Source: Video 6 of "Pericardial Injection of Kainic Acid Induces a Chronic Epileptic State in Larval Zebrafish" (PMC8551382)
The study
The authors inject kainic acid, or vehicle alone, into the pericardium of 3-day-old zebrafish larvae (nacre background) and examine the brain and behaviour over the following days.

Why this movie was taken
It belongs to a pair used to record fine tail movement that standard tracking systems miss. This larva is the vehicle control (5% dextran rhodamine B in phosphate buffer); Movie 5 is the kainic acid counterpart. Larvae were positioned in 1% methylcellulose and imaged on a Leica DMi8 microscope at 10x for 30 s, with movement scored as frame-by-frame pixel changes in a part of the tail. Single panel, transmitted light, with no fluorescent marker shown. The file has 60 frames; frame interval, scale and exact age at filming (within 1 to 4 days after injection) are not given for it.

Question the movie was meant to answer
Does the tail of this larva move during the recording, and if so how, how often and how much?

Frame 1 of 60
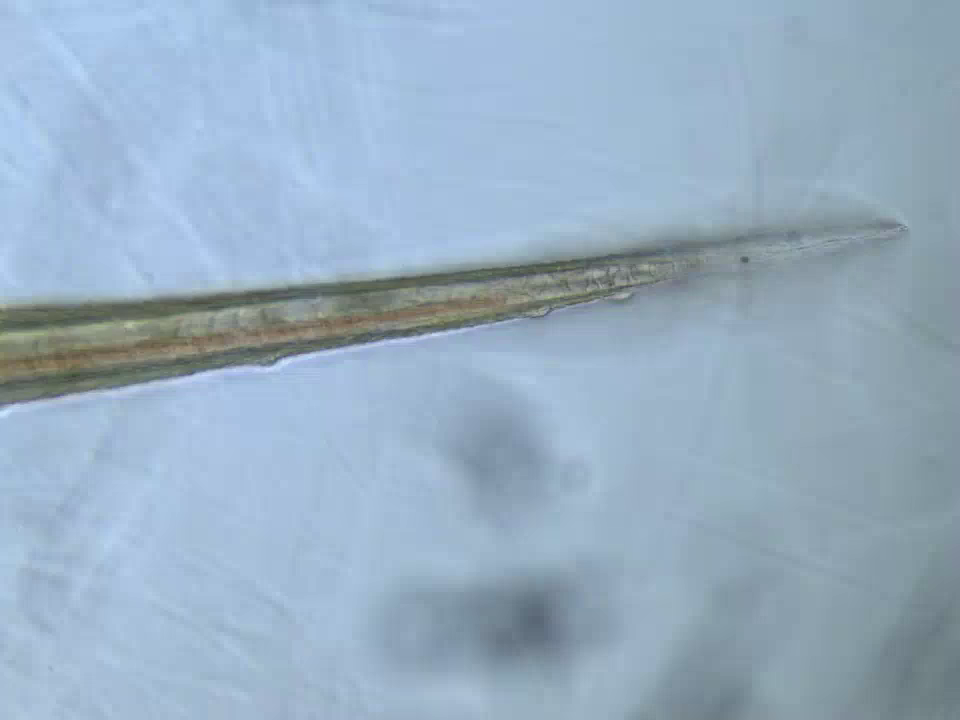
The larva's tail is the motor output of a circuit running from brain to muscle. Hindbrain neurons send commands down the spinal cord, where local networks drive motor neurons that release acetylcholine onto the segmented muscle on each side. In healthy larvae, crossed inhibition makes the two sides contract alternately, so the tail bends around the notochord, which resists shortening and springs back. Kainic acid activates glutamate receptors and can overexcite such circuits. This larva received vehicle only, so it gives the baseline of spontaneous movement, against which twitches or lost movement in treated siblings can be judged. Methylcellulose adds viscous drag but does not block nerve or muscle.

The tail now lies straight, with neither flank visibly shortened, so no bend is under way. The fin fold appears as a thin taper to the tip, so the larva is probably seen close to its dorsoventral axis, and most of a side-to-side bend would sweep across the field. It is probably partly rolled: the haemoglobin-tinted band, probably blood in the axial vessels, lies nearer one flank, and that flank's edge is crisper than the other's. Part of any bend would then leave the focal plane. Muscle probably forms the denser strips along both flanks, with the notochord between them. The one crisp edge argues against fast movement during this exposure, but one frame cannot separate rest from a pause between movements.

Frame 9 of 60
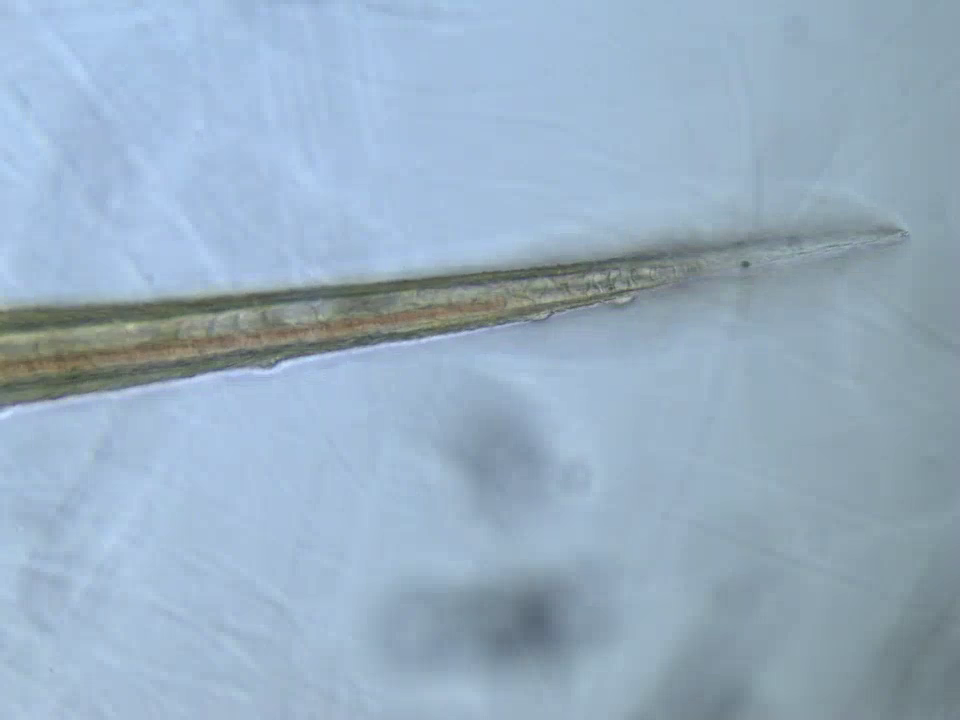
The larva's motor system produces no visible swimming bend or twitch here. The tail stays straight, without the alternating flank contractions that crossed inhibition would pattern. It does make a very slow, slight swing to one side: the tip and the dark spot in the caudal fin shift in the same direction in small steps, by only about a twentieth of the trunk's width, while the trunk nearer the body shifts about a third as far. Fixed marks elsewhere in the field stay put, so stage drift does not explain this. A small particle beside the tail moves slightly the same way, so the nearby medium is probably moving too.

Because the displacement grows toward the tip without any local kink, the tail is probably pivoting from further forward. The gradual, one-way course fits passive settling, with the stiff notochord and body wall creeping through viscous methylcellulose, better than a burst of motor neuron firing. Weak tonic muscle contraction or a small shift of the whole body remains possible. If these 60 frames span the 30 s recording, they are about half a second apart, so a brief twitch that fully recovered between frames could be missed.

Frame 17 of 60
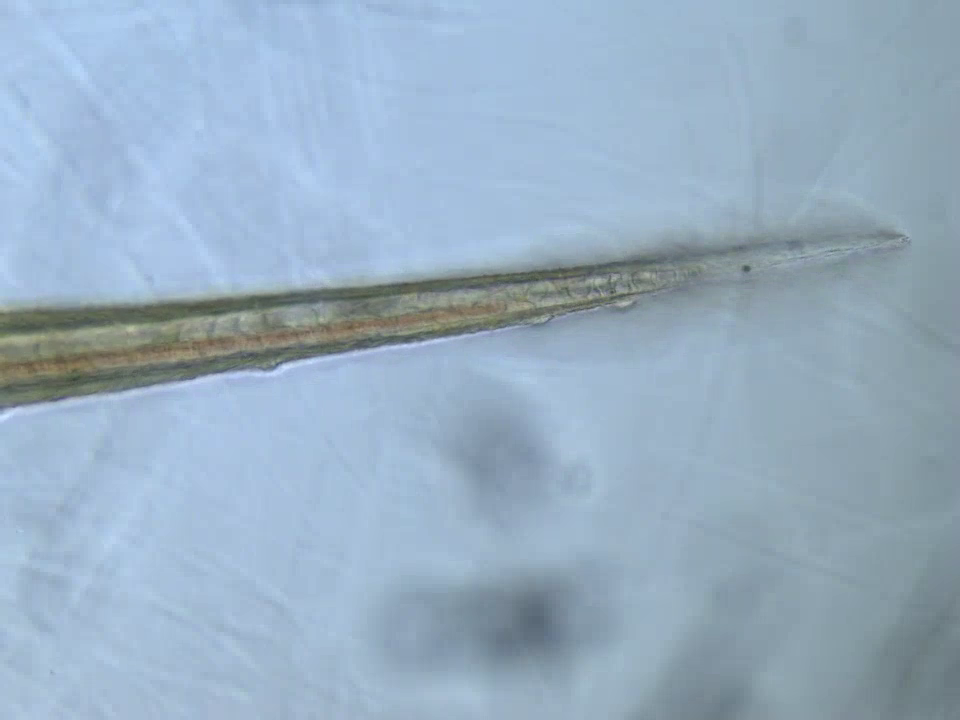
The larva's swimming circuit still produces no visible output: the tail stays straight, and neither flank shortens or bulges as it would if motor neurons were driving muscle on one side. The slow swing continues the same way in small steps, with no reversal. The tip and the caudal-fin spot shift two to three times as far as the trunk nearer the body. Fixed marks in the field stay put, while the particle beside the tail again drifts along with it.

This persistence without recoil further favours passive creep. A twitch would normally start abruptly and then relax, as the notochord and body wall spring back. Slow settling of the body through methylcellulose probably explains the drift, though weak sustained muscle tone is not excluded.

The quiet stretch does not suggest a motor deficit, because healthy larvae typically move in bouts separated by rest. For the scoring, though, even this drift would change pixels along the tail's edges, so a low movement score need not mean neural activity.

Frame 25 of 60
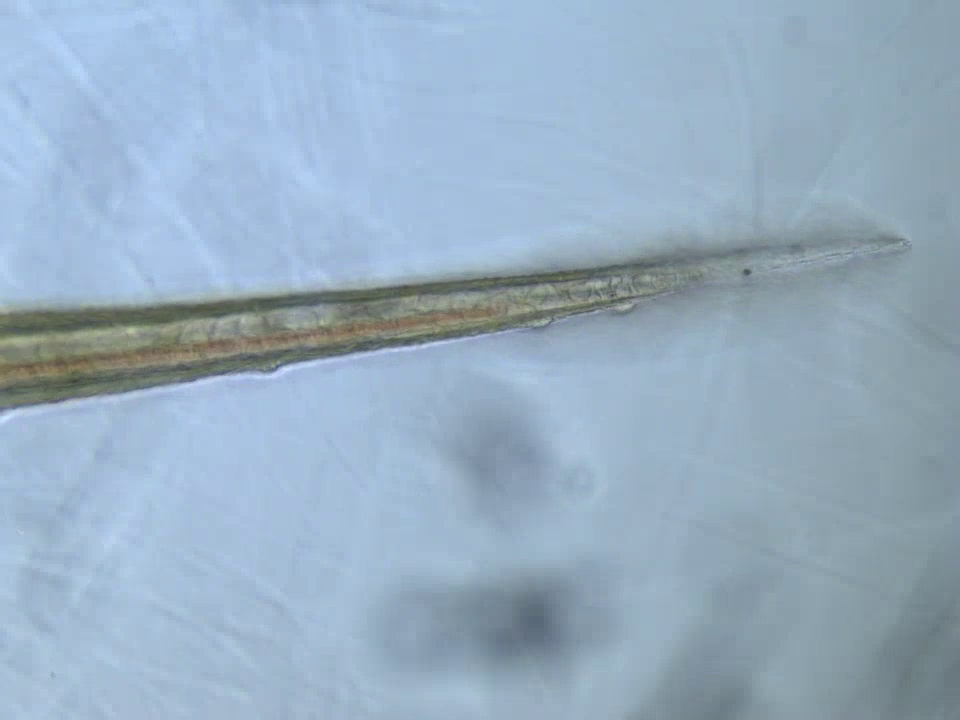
The larva's spinal motor circuit remains without visible output, so the tail stays in a resting posture. It bends to neither side, and the small bumps along one flank keep their spacing, so the skin and muscle beneath them are not measurably shortening. Motor neurons firing a burst onto that side would draw such landmarks together and curve the tail.

The tip and caudal-fin spot creep slightly further the same way, and the trunk nearer the body follows at the same pace as before, by less than half the tip's shift. Because the tail turns almost as one straight rod, this steady course, again without reversal, fits passive settling of the larva in methylcellulose better than elastic unbending within the tail. Very weak asymmetric muscle tone further forward could produce a similar drift.

The axial blood band persists, but blood cells cannot be followed individually, so the frames do not show whether flow is normal. In this vehicle larva, the interval is best read as rest between possible bouts, with no sign of spontaneous twitching at this sampling.

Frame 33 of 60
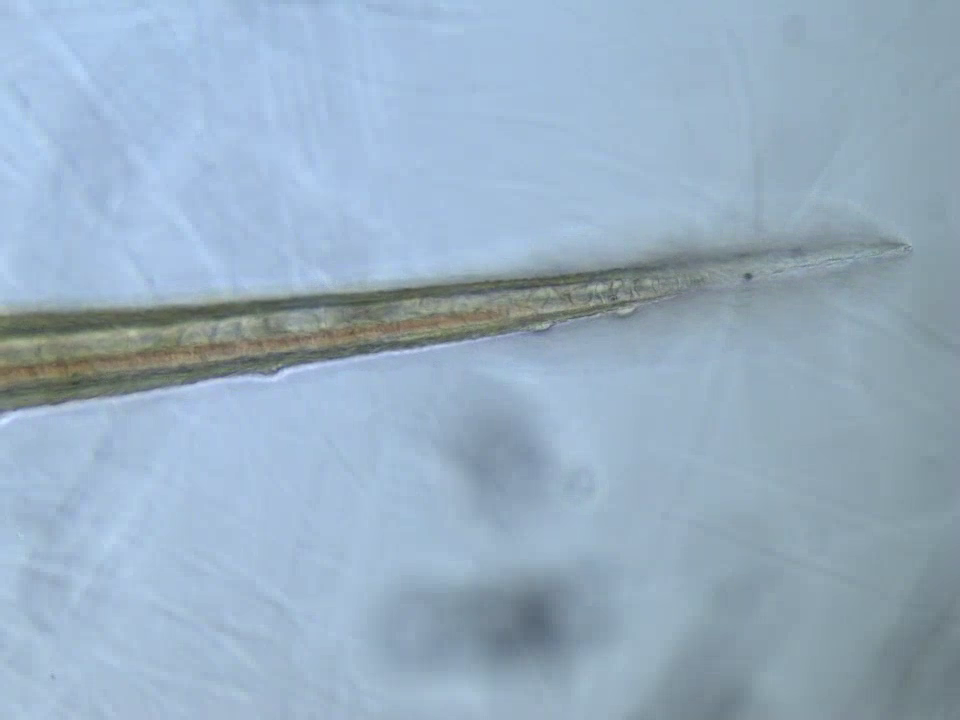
The larva's motor circuit stays without visible output. The tail holds its straight resting posture, and the flank bumps keep their spacing, so the muscle on that side is not measurably shortening. The tip and the caudal-fin spot creep a little further the same way, in small steps without recoil. Fixed marks in the field do not move, while the particle beside the tail drifts along with it.

The trunk nearer the body keeps shifting at its steady pace, by less than half as much as the tip. Since frame 1 the tail has turned by a little under one degree, nearly as a rigid rod, about a point forward of the field. This favours the whole larva turning or settling slowly in methylcellulose over elastic unbending within the tail. Weak muscle activity further forward could look the same.

The roll of the body still limits this reading, because small contractions that tilt the tail out of the focal plane would be harder to see. The tail's sharpness has stayed steady, however, so there is no sign that it is rising or sinking. At this sampling, the vehicle larva still appears to be resting.

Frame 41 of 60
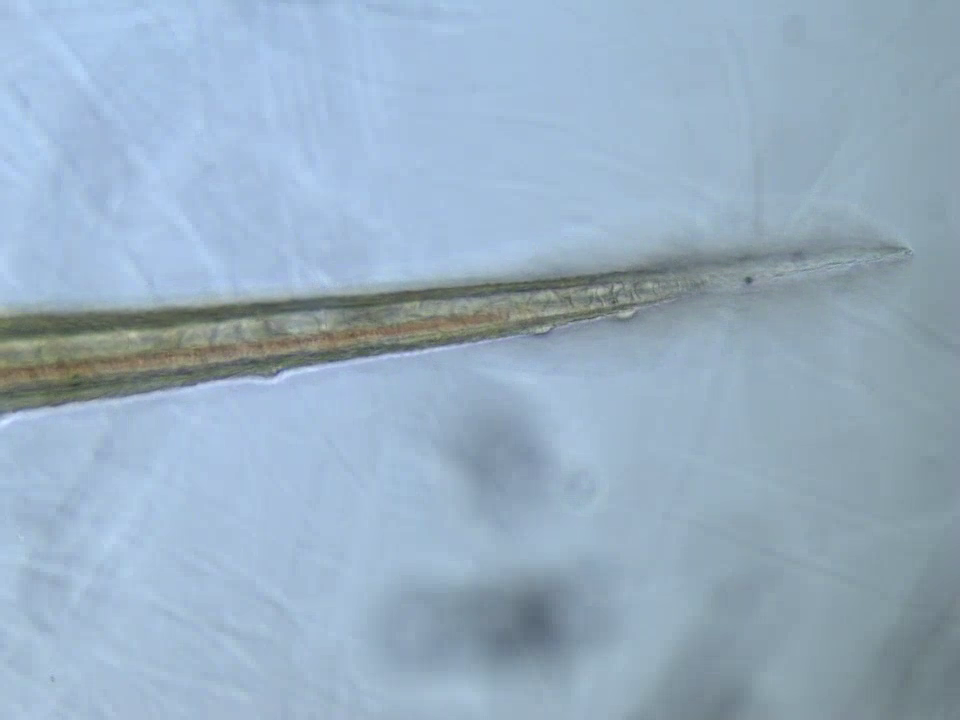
The larva's motor circuit remains without visible output. The tail stays straight, its flank bumps keep their spacing, and the caudal-fin spot and tip creep the same way by about as much as over recent intervals. The trunk nearer the body follows by a smaller amount, which again suggests a pivot forward of the field. Fixed marks stay in place, while the particle beside the tail continues to drift the same way.

The duration now helps to separate the explanations. Larval tail bends normally last milliseconds to hundreds of milliseconds, because motor neurons fire in brief bursts and muscle relaxes once calcium is pumped back into its stores. A drift spanning two-thirds of the recording would need prolonged, finely graded firing on one side, yet no flank visibly shortens. Slow settling of the body in methylcellulose is therefore the simpler, though unproven, explanation. The vehicle larva still appears to be resting, although twitches completed between frames would be missed.

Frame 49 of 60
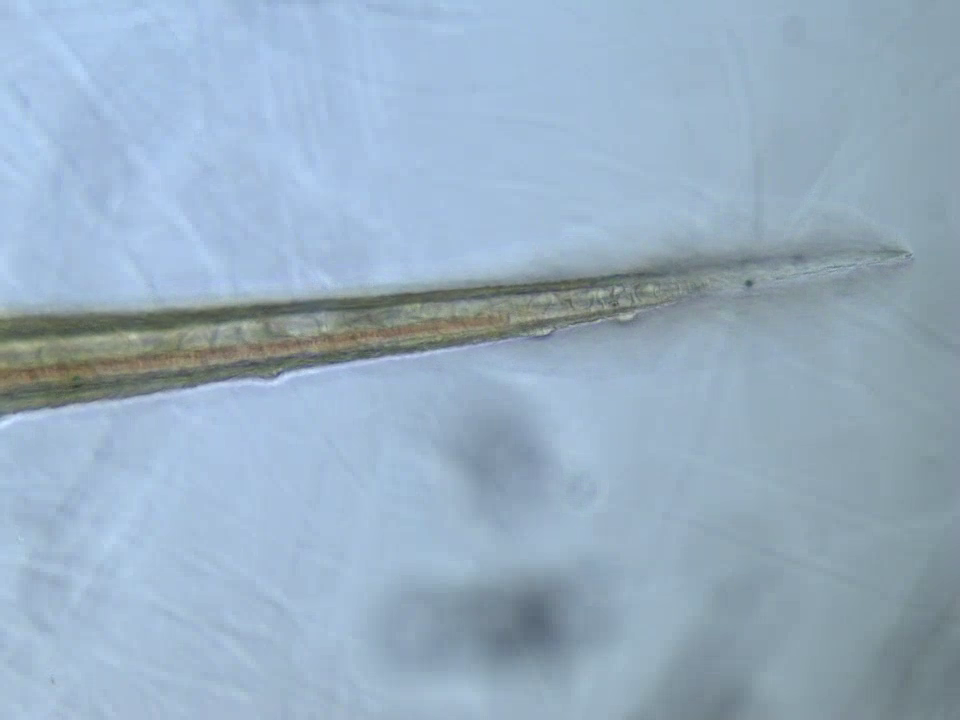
The larva's motor circuit still produces no visible bend or twitch. The tail remains straight and the flank bumps keep their spacing, while the tip and caudal-fin spot creep slightly further in the same direction. The trunk nearer the body follows by less, so slow settling around a pivot forward of the field remains the simplest explanation.

This continued quiet is consistent with the way swimming is controlled at this age. In younger zebrafish embryos, electrically coupled spinal neurons produce spontaneous coiling, but by 4 to 7 days, swimming normally comes in bouts, started largely by glutamatergic drive from the brainstem. Without that drive, motor neurons probably stay below the threshold for a bout. The vehicle larva therefore probably rests because no command is being sent, although the tail alone cannot show this, and unresponsive muscle would look the same without a movement to test it.

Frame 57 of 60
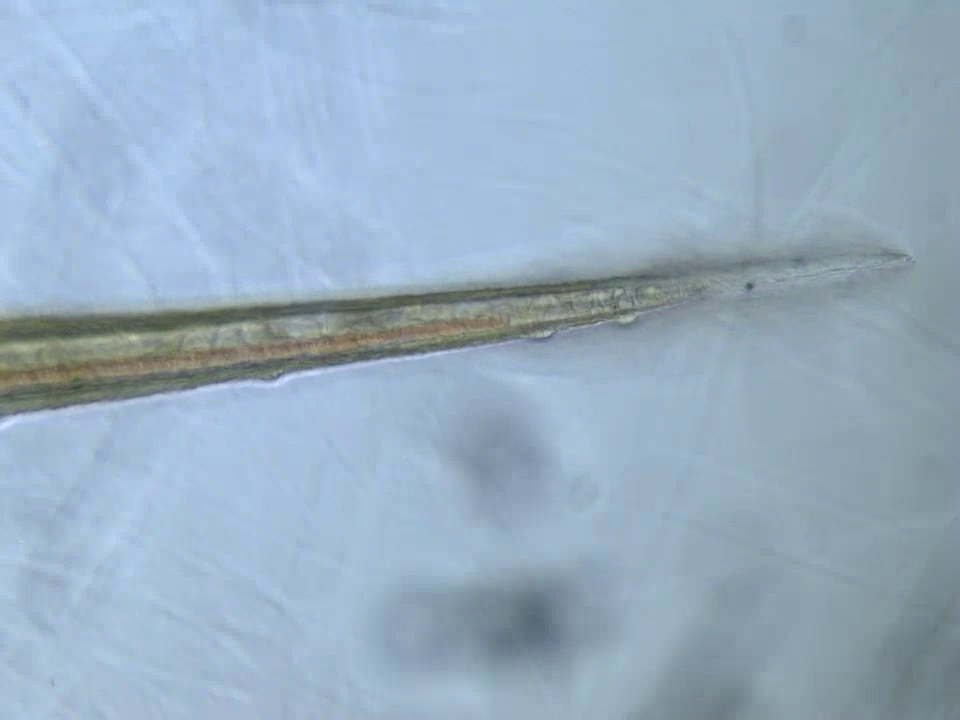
The larva's motor circuit ends this stretch as it began, with no visible bend or twitch. The tip and caudal-fin spot creep slightly further the same way, with the trunk following by less, and the flank bumps keep their spacing, so slow settling remains the simplest explanation.

The tail's passive skeleton helps explain why it pivots without curving. The clear compartments between the muscle strips are probably vacuolated notochord cells, whose fluid pressure within a tight sheath stiffens the axis. They show no visible change in outline, so there is no sign that muscle is bending the axis.

For the movie's question, this vehicle larva shows a small, one-way drift and no detectable active movement at this sampling. Repeated twitches in a kainic acid sibling would stand out against this baseline, but a still sibling would not demonstrate a deficit, because this control rests too. One short recording also cannot establish how often vehicle larvae normally move.

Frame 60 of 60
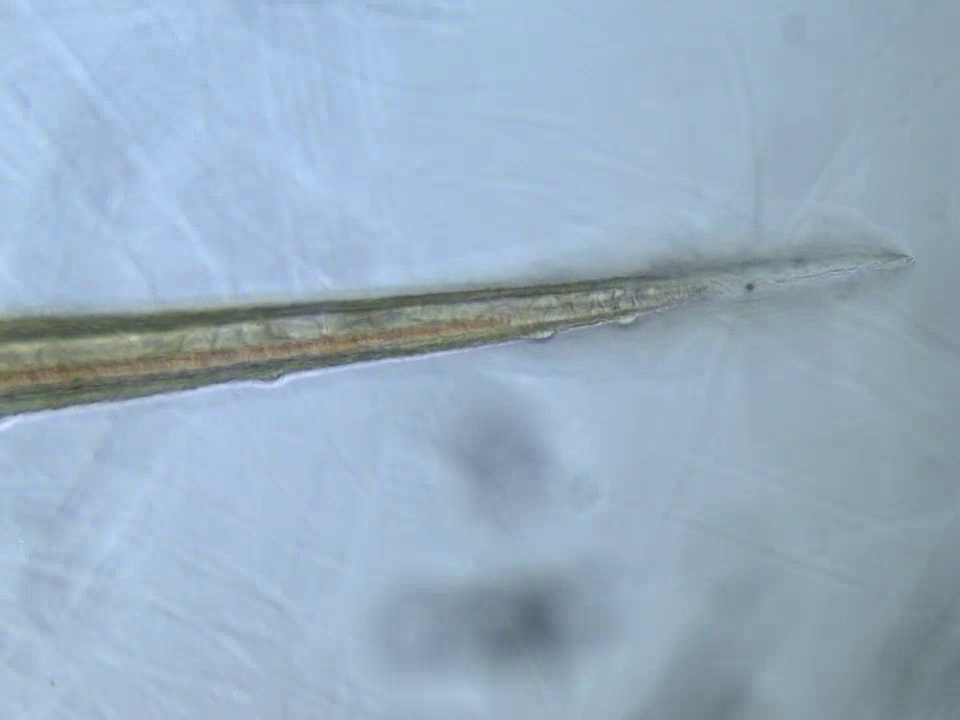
The larva's motor circuit stays quiet to the end of the movie. The tail keeps its straight resting posture, and the flank bumps, notochord compartments and blood band hold their positions relative to one another, so muscle on neither side visibly shortens. Over these last three frame steps the tip, caudal-fin spot and trunk all creep on in the same direction, by less than a hundredth of the trunk's width. The slow settling has therefore not stopped, although these final steps are among the smallest.

For the movie's question, this vehicle larva shows no active tail bend or twitch at this sampling, only a slight one-way drift, which is probably passive. The simplest reading is a resting larva whose spinal circuits are not being driven to start a bout. Without a touch response or a spontaneous bout, however, the recording does not test whether the pathway from brainstem to muscle could produce one.

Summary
A larva's tail moves when brainstem commands drive spinal circuits whose motor neurons contract muscle on alternate sides, bending the stiff notochord. None of that output appears here. From frame 1 to frame 60 (about 30 s, if the file spans the stated recording) the tail stays straight, and the flank bumps and notochord compartments keep their arrangement, so muscle on neither side visibly shortens.

The only motion is a slow, one-way swing of about 1.3 degrees, in which the tail turns almost as a rigid rod about a point forward of the field. The tip travels about a third of the trunk's width (measured where the trunk enters the field) and the trunk nearer the body about a third as far as the tip. The swing slows: the tip covers roughly two-fifths less in the eight frames to frame 57 than in the first eight, but it is still creeping at the end. Fixed marks in the field exclude stage drift. Slow settling of the body in viscous methylcellulose is the simplest explanation.

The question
The movie answers partly. The tail moves, but only as one continuous, slow drift, with no reversal, twitch or swimming bout. Each frame step moves the tip by about a hundredth of the trunk's width or less, too little to count as a separate movement. Active movements therefore number zero at this sampling.

The kainic acid counterpart shows that movement can be caught this way: its tail swings to and fro and passes in and out of focus repeatedly through the recording, neither of which happens here. If frames are about half a second apart, isolated twitches completed between them could still be missed, and a partly rolled larva would hide some bending. Because drift alone changes pixels, a non-zero score would not prove muscle activity. One resting control and one treated larva cannot establish normal movement frequency or an effect of kainic acid.

The rest is long compared with open water, where an example 10-day-old larva made eight bouts in 15 s [PMC5466685]. Restraint in methylcellulose may contribute, but this movie cannot test that.

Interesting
1. A small particle beside the tail, on the side it swings toward, drifts in broadly the same direction. Either the tail pushes the medium, or the medium, still relaxing after positioning, carries the tail. The particle alone cannot prove passive motion, because a tail driven by muscle would push the medium too. Tracer beads beside an anaesthetised or paralysed larva would show whether the drift persists without muscle activity.

2. The rounded flank bumps, two of them close together toward the tail end, could be lateral-line neuromasts, sensory organs that detect water flow. By 72 hours, a line of them runs along each side of the body, with a cluster of two to three at the end of the tail [PMC2794270]. Confidence is low to moderate, because skin folds or damage could look similar. A hair-cell dye such as DASPEI or FM1-43 would identify them. Bursts of swimming away from suction depend on tail neuromasts [PMC3343021], so methylcellulose might dampen their input and favour rest, testable by comparing larvae in different media.

3. The blood band ends before the tail tip, at the same place on the body throughout. It may mark where the caudal artery turns back into the vein, which is plausible, though focus or roll could hide its continuation. High-speed imaging or labelled red cells would locate the turn and test whether flow is normal after pericardial injection.

